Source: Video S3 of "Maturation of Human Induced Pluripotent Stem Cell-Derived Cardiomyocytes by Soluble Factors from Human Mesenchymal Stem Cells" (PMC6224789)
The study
The authors differentiate human induced pluripotent stem cells (line 253G1) into cardiomyocytes, culture them with or without human bone-marrow mesenchymal stem cells (MSCs) or the factors these secrete, and compare the cardiomyocytes' properties.

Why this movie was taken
It is a representative recording for motion analysis of contractility. The cardiomyocytes are in the CM+SF group: they shared medium with MSCs for 3 days across a porous Transwell membrane, without direct contact, and the MSCs were removed before the assay. Single panel, greyscale, with no fluorescent marker and no velocity colours; a separate movie shows the colour-coded version. No clock or scale bar is visible in the frames supplied; frame interval and scale are not given.

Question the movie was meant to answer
Do the cells in this culture move, and if so, how much of the field moves and with what timing and speed?

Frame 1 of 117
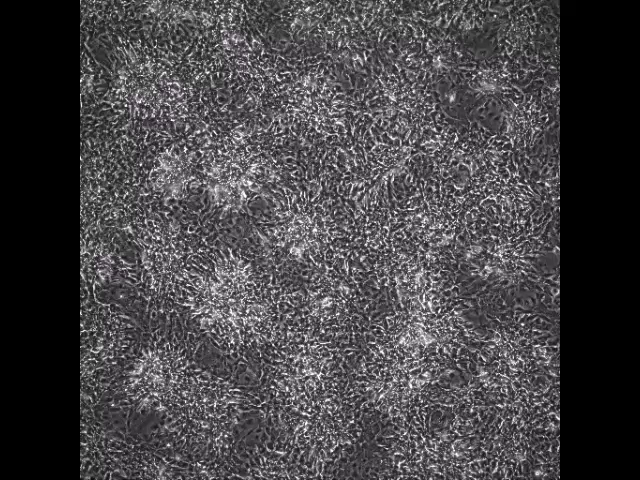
The culture is a near-confluent sheet of cardiomyocytes made from human iPS cells, and it should work as an electrically coupled muscle. In such sheets, pacemaker-like cells depolarise spontaneously and gap junctions pass the action potential on. Calcium entry then triggers calcium release from the sarcoplasmic reticulum, and myosin shortens the sarcomeres until calcium is pumped away and the cells relax. Because the cells adhere to the dish and to each other, each beat should appear as a small tug and return rather than as migration.

These cardiomyocytes shared medium with MSCs for three days, so any effect had to travel as secreted factors. The movie probes the mechanical output: how much of the sheet moves, how synchronously and how fast.

For now, the cells are packed edge to edge almost everywhere, which gives force and current a continuous path. Dense mounds with elongated cells splayed around them suggest multilayered clusters pulling on their neighbours, though uneven seeding could produce them too. Between them lie smooth, low-contrast patches of thin, flat cells, possibly non-myocytes, which without a marker I cannot identify; these might move little or only be dragged passively. A single frame cannot tell whether the sheet is resting or contracted.

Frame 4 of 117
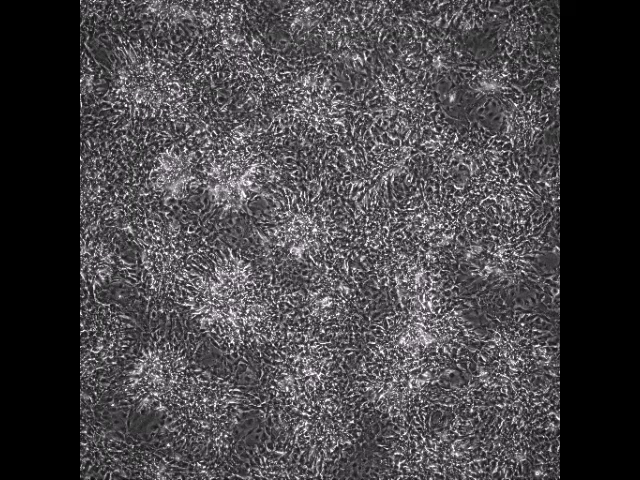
A contraction is sweeping across the cardiomyocyte sheet, so these cells do beat and are probably coupled. In the second frame the mound nearest the upper-left corner and the right-hand paired mound are already partly drawn in, while the central and large splayed mounds still lie slack. By the third frame those two have begun to gather, with the mounds farthest toward the lower edge behind them, and by the current frame every mound is fully drawn in.

Cells move toward the middle of their own mound, as expected if sarcomeres shorten in a thick cluster whose surroundings are anchored. The movement is tiny, at most about a thousandth of the field's width, and the streaks converging on the right-hand paired mound are its most visible sign.

A spread of about two frames from corner to opposite edge suggests an action potential passing between cells through gap junctions. Calcium entry and release would then trigger shortening in turn, though nothing here reports voltage or calcium. The first frame shows most mounds contracted and they slacken in a single step by the second, so part of a preceding relaxation is probably missing from the recording.

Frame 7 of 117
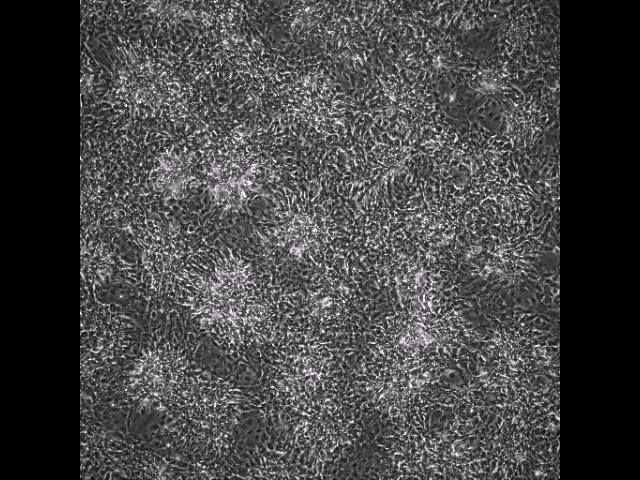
The sheet is holding its contraction. All the mounds stay drawn in from frame 4 to frame 6, including the large splayed mound, the central mound and the small cluster beside the upper-right flat patch, so the near absence of change here is a contracted plateau rather than rest. In cardiomyocytes this phase lasts while cytosolic calcium stays high enough for myosin to keep cycling on actin, with the stretched adhesions and neighbouring tissue carrying the load.

By frame 7 the mound nearest the upper-left corner and the right-hand paired mound have begun to slacken, while the mounds that contracted after them remain fully shortened. The tissue that led the contraction therefore also leads the release. That order would follow if each region runs the same calcium transient, started slightly earlier near the corner. It does not show where the pacemaker cells lie, because the wave could have entered the field from outside.

The displaced tissue has not yet returned, so the beat is still incomplete, and without a frame interval the length of this plateau cannot be turned into seconds.

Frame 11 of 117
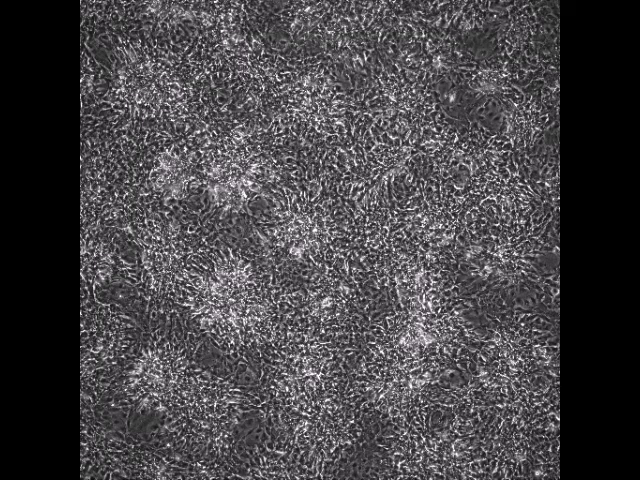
The sheet is relaxing, which completes the beat. The corner mound and the right-hand paired mound lose half their shortening by about frame 8. The central mound and its compact clump follow around frame 9, and the large splayed mound and the elongated cells beside the central mound nearer frame 10. By frame 11 nearly all have returned to their slack positions. As calcium is pumped back into the sarcoplasmic reticulum and out of the cell, cross-bridges detach and the strained adhesions and neighbours pull each mound open again.

The loosening of the right-hand paired mound from streaked to granular is therefore mechanical, and the small cluster beside the upper-right flat patch opens with it, a little later. Both belong to a release that crosses the sheet from the same corner as the contraction did.

The cells come back to where they started, so the shortening was elastic. The release is spread over more frames than the gathering was, as is usual in heart muscle, where calcium removal is slower than its release.

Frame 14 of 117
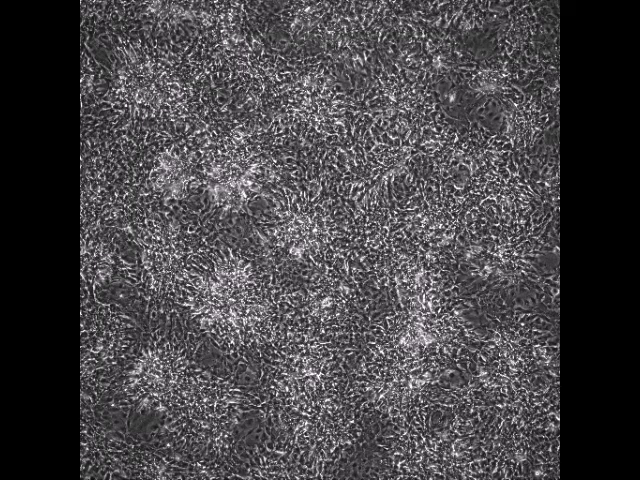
The next contraction is starting after a short rest. The sheet is slack at frames 12 and 13, when calcium should be low and pacemaker-like cells drift toward threshold. Then within one frame interval the mound nearest the upper-left corner and the right-hand paired mound draw about halfway in, the latter gathering again into streaks on its flank. Its left-hand partner has just begun to move.

The large splayed mound, the central mound and the elongated cells beside it have not yet moved. This matches the start of the previous beat, in which the same two mounds led and the rest followed a frame or so later, so the contraction has probably not reached them yet. It is not evidence that they are uncoupled or held too firmly.

The two starts are about 12 frames apart. Two beats suggest a rhythm without proving it, but the same leading region in both argues for a wave with a fixed entry site. That could be a pacemaker focus near the corner or excitation arriving from outside the field.

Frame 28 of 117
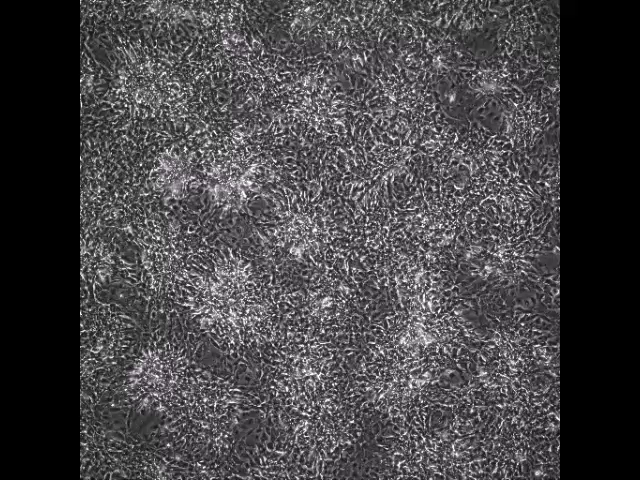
The sheet completes one whole beat and begins another. After the start seen at frame 14, the other mounds follow, all are drawn in from about frame 17 to 20, and they release to a slack state by frame 25. The next wave again begins in the corner mound and the right-hand paired mound near frame 27. By frame 28 these two are almost fully shortened, the central and large splayed mounds are about halfway, and the mound nearest the lower edge has not yet moved.

Its starts are now about 12 and then 13 frames apart, so this is a regular spontaneous rhythm, as expected from pacemaker-like cells depolarising at a steady rate.

Thin cells in the flat patches between mounds are stretched by roughly 1% in area at most while the mounds shorten, and recover as the mounds release. They are probably pulled passively, whether or not they are myocytes. The cells keep their neighbours throughout, with no migration, detachment or new gap. A sheet-wide change of fine detail at frame 26 is image compression and falls in the rest between beats.

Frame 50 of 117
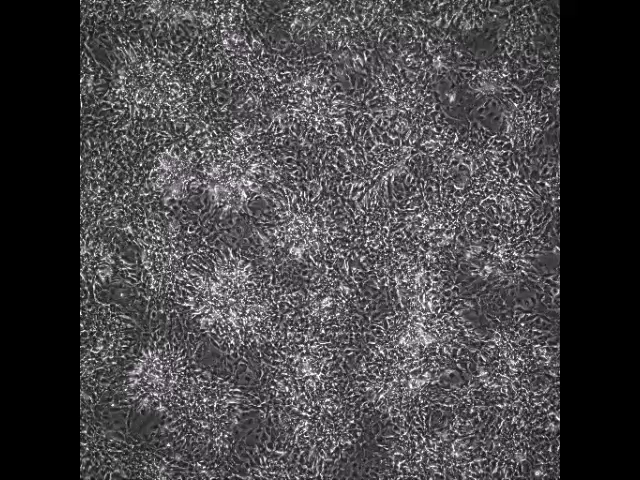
The sheet relaxes from its fourth contraction and comes to rest. Since frame 28 it has finished the third beat, drawn in around frames 30 to 33 and slack by 37 to 39. It then ran a fourth, which started in the corner mound near frame 40, held every mound shortened around frames 44 to 46 and released by frame 50. The right-hand paired mound loses half its shortening by about frame 47, the large splayed mound about one frame later.

Within a single mound, shortening takes about one and a half frames and release about two. Fast gathering and slower relaxation fit calcium being released quickly and removed more slowly. Tissue stays more than half shortened for roughly half of each cycle, a long contraction that could reflect slow calcium removal or a long action potential in immature cells, neither of which is reported here.

The small cluster beside the upper-right flat patch shares each beat, as do the mounds between it and the paired mounds. The movement is therefore sheet-wide, and small only because the tissue is anchored.

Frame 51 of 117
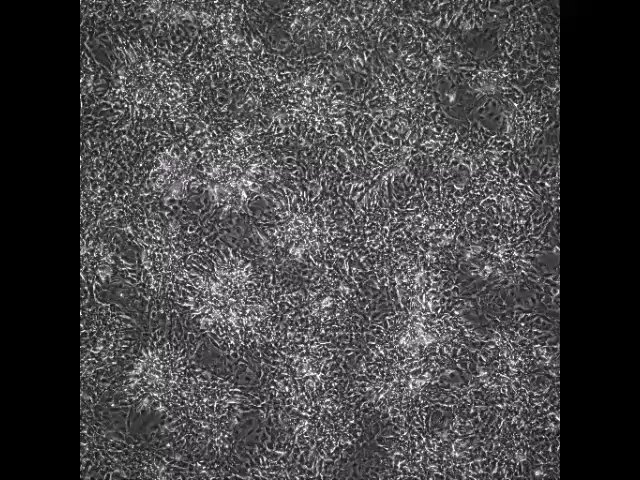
The sheet is at rest between beats. Every mound had released its shortening by frame 50, and none pulls inward in this one-frame step. The corner mound and the right-hand paired mound, which have led each contraction so far, are as slack as the rest. In this phase calcium should be low and cross-bridges mostly detached, while pacemaker-like cells drift toward their next threshold.

Fine detail sharpens across thick mounds and thin flat patches alike, without a shared direction of movement. This is an image-compression refresh, and it explains why the right-hand paired mound looks streaked again without having contracted. The relaxation that ended at frame 50 still stands, because it unfolded over several frames as a displacement that returned.

The slight change at the margin of the small flat patch beside this mound is also part of the refresh and gives no evidence that a wave has begun.

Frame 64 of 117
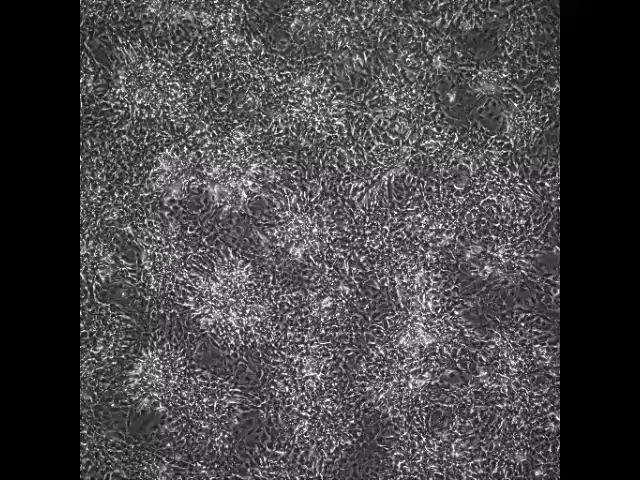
The sheet runs through its fifth complete beat. The corner mound and the right-hand paired mound draw in near frame 53, the central and large splayed mounds about one frame later, and the mound nearest the lower edge about half a frame to a frame after that. All are held in around frames 56 to 59. The right-hand paired mound has released by half near frame 60, the large mound near 61, and the sheet is slack again by 63 to 64.

The start again comes about 13 frames after the last one, so the pacemaker is steady and the wave takes the same route each time. A repeated path is what a fixed focus feeding coupled cells would give, though separate clusters with slightly different delays after one excitation could look similar.

The softer texture of the right-hand paired mound at frame 64 is its relaxed state. The splayed margins and the compact clump look unmoved by eye only because each travels a thousandth of the field or less before adhesions and neighbours bring it back.

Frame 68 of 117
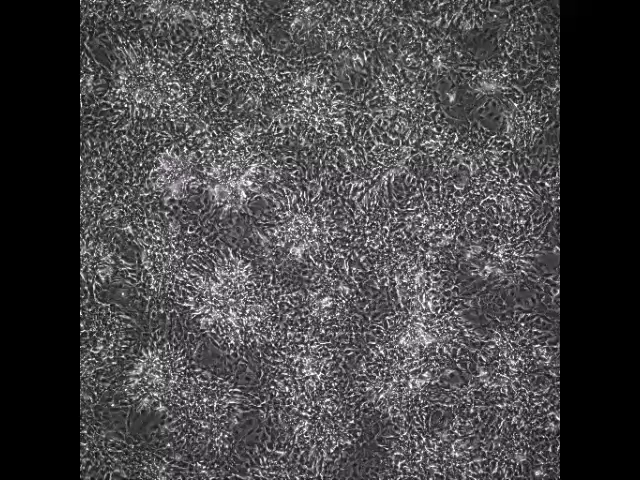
A new contraction wave crosses the sheet. The mounds are slack through frame 65. At frame 66 the corner mound and the right-hand paired mound are about halfway in, the latter gathering into streaks that converge on its lower centre. At frame 67 the central mound, its compact clump and the large splayed mound reach halfway, and by frame 68 even the mound nearest the lower edge is more than half shortened. The large splayed mound thus takes part, but its texture changes less than that of the paired mound.

The small cluster beside the upper-right flat patch brightens as it gathers, about half a frame after the right-hand paired mound. Tissue between these two sites shortens in sequence as well. That is what one excitation spreading through gap junctions would produce, although only voltage or calcium imaging could show it directly.

The order matches earlier beats, and this start follows the last by about 13 frames, so rhythm and route are both stable. The fine texture change is local movement here, because it grows over several frames and in a fixed order.

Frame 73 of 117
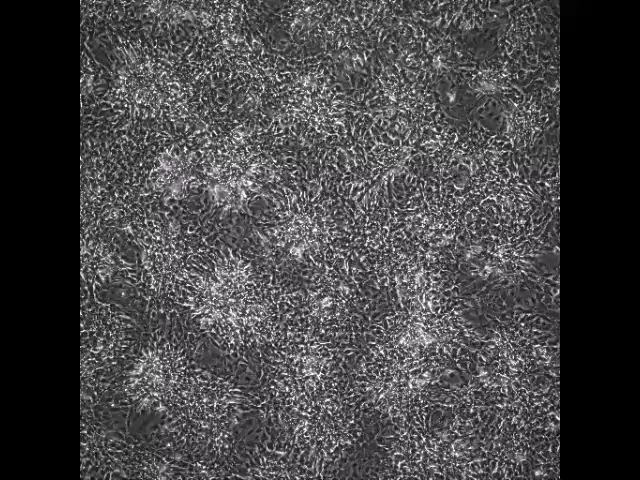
The sheet holds its contraction and then starts to release. All mounds stay drawn in around frames 69 to 71. By frame 72 the corner mound and the right-hand paired mound have begun to slacken, and by frame 73 they have lost more than half their shortening, the latter turning from streaked to granular. The large splayed mound and the mound nearest the lower edge are still almost fully shortened.

The small cluster beside the upper-right flat patch is also still mostly gathered, so it releases later than the paired mound and not in step with it. The release therefore travels from the corner just as the contraction did, and each region probably holds its contraction for a similar time after its own activation.

As calcium is cleared and cross-bridges detach, stretched adhesions and neighbouring thin cells pull each mound back open. In another iPS-cardiomyocyte sheet, spontaneous contraction began at several sites and relaxation started near the centre (PMC7511828), so a shared corner lead for both phases is a feature of this culture and not a rule.

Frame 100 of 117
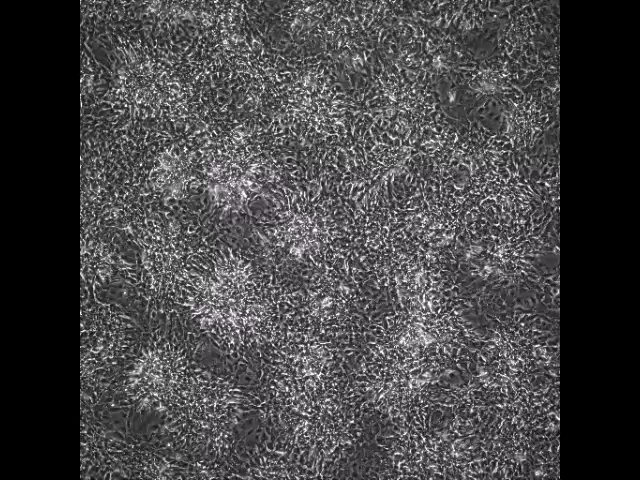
The cardiomyocyte sheet is partway through relaxing from its eighth contraction. Since frame 73 it has come to rest, contracted again from about frame 79, released around frame 87 and rested near 90. It then contracted once more from about frame 92, with all mounds drawn in around 96 to 97. At frame 100 the corner and right-hand paired mounds have almost fully released, the large splayed mound is about half released and the mound nearest the lower edge is still mostly shortened.

Frames 87 and 100 fall at nearly the same point of the cycle, so similar texture at both says nothing against the beat. A tonic rise in tension is not needed, since between them the tissue opens fully, shortens and opens again.

Starts remain 13 frames apart and the route is unchanged, which speaks for a stable pacemaker. The sheet keeps its architecture through every cycle, so adhesions and cell contacts withstand the repeated load without migration or tearing. Blocky tint changes near frame 76 are compression and do not follow the beat.

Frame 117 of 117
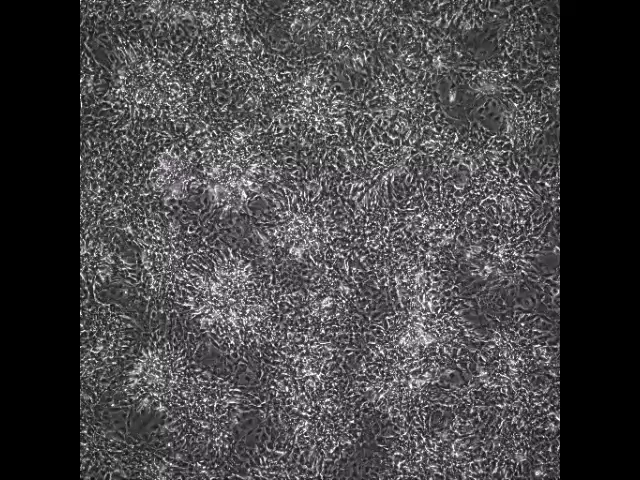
The sheet ends the recording relaxed, after one more complete beat. It finishes the release in progress at frame 100 and rests to about frame 104. The corner and right-hand paired mounds start to draw in near frame 105, the central and large mounds follow about one frame later, and the mound nearest the lower edge comes last. All are held in around 108 to 111, release by half between about 111 and 113, and lie slack again at 115 to 117.

This is the ninth contraction wave in the recording, with starts about 13 frames apart after a slightly shorter first interval. The unchanged rhythm and order show that neither the pacemaker nor the path of activation has drifted.

Frames 104 and 117 are both resting frames one cycle apart, so their likeness hides the beat between them. The thin cells between the paired mounds look sharper after a compression refresh at frame 101, which is separate from the contraction. Without a frame interval or scale, beats per minute and speed stay unknown, and this culture alone cannot show what the MSC factors did.

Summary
This sheet of iPS-derived cardiomyocytes beats spontaneously, regularly and almost everywhere. Nine contraction waves cross it, with the sheet half contracted at about frames 3, 15, 28, 41, 54, 67, 80, 93 and 106. The first interval is about 12 frames and the others about 13. In each wave the mound nearest the upper-left corner and the right-hand paired mound shorten first, the central and large splayed mounds about one frame later, and tissue toward the lower and right edges last, about two frames after the start. Release follows much the same order. Frame 1 catches most mounds still contracted, and part of that relaxation seems to be missing before frame 2.

Cells move toward the middle of their own mound and return. Mound centres lose roughly 2% of their area while thin tissue between them is stretched by up to about 1%, so myocytes in clusters probably pull compliant neighbours. Movements are at most about a thousandth of the field's width, which is why the sheet can look still, and no lasting rearrangement results. Sheet-wide steps at frames 26, 51, 76 and 101 are compression and do not follow the beat.

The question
Yes, the cells move, and over most of the field. About four fifths of it moves measurably with the 13-frame rhythm, a minimum because the least-moving places fall below detection. They are mainly seams between mounds and parts of the flat patches. The velocity-coloured companion movie, apparently of the same field, is coloured over up to about 90% of the area at once. Timing is a wave taking about two frames of the 13-frame cycle to cross the field. Within a mound, shortening takes about one and a half frames and relaxation about two, and tissue stays more than half shortened for about seven. Beats per minute and speed cannot be given without frame interval and scale. In another field from the same study, probably the untreated one, the same measure finds movement in a little over a third of the area, smaller displacement, a cycle of about 15 frames and less uniform timing. One field of each, at unstated scale, cannot establish an effect of MSC factors, though the difference is in the direction of wider, stronger and better-aligned beating.

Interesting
1. The same corner leads every beat in both contraction and release. One focus, or excitation entering from outside the field, probably feeds coupled cells. In another iPS-cardiomyocyte sheet, excitation spread one way, but contraction began at several sites and relaxation near the centre (PMC7511828), so mechanical order need not equal electrical order. Confidence: high for the mechanical sequence, moderate for coupling. Test: optical mapping of voltage with motion analysis, then pacing from the opposite corner and partial gap-junction block.

2. Flat patches and tissue around mounds widen as mounds shorten and recover afterwards. Their cells may be non-myocytes, or weaker myocytes overpowered by thick clusters; stretch alone does not distinguish them. Confidence: high that they stretch, low for identity. Test: stain the same field for cardiac troponin and vimentin, image calcium there, and release a neighbouring mound by laser cutting.

3. Contraction occupies about half of each cycle and release is slower than shortening. Slow calcium removal or a long action potential in immature cells could cause this, as could sluggish recoil of passive tissue. Confidence: moderate for duration, low for cause. Test: simultaneous calcium, voltage and traction-force recording, with and without drugs that slow or speed calcium uptake.

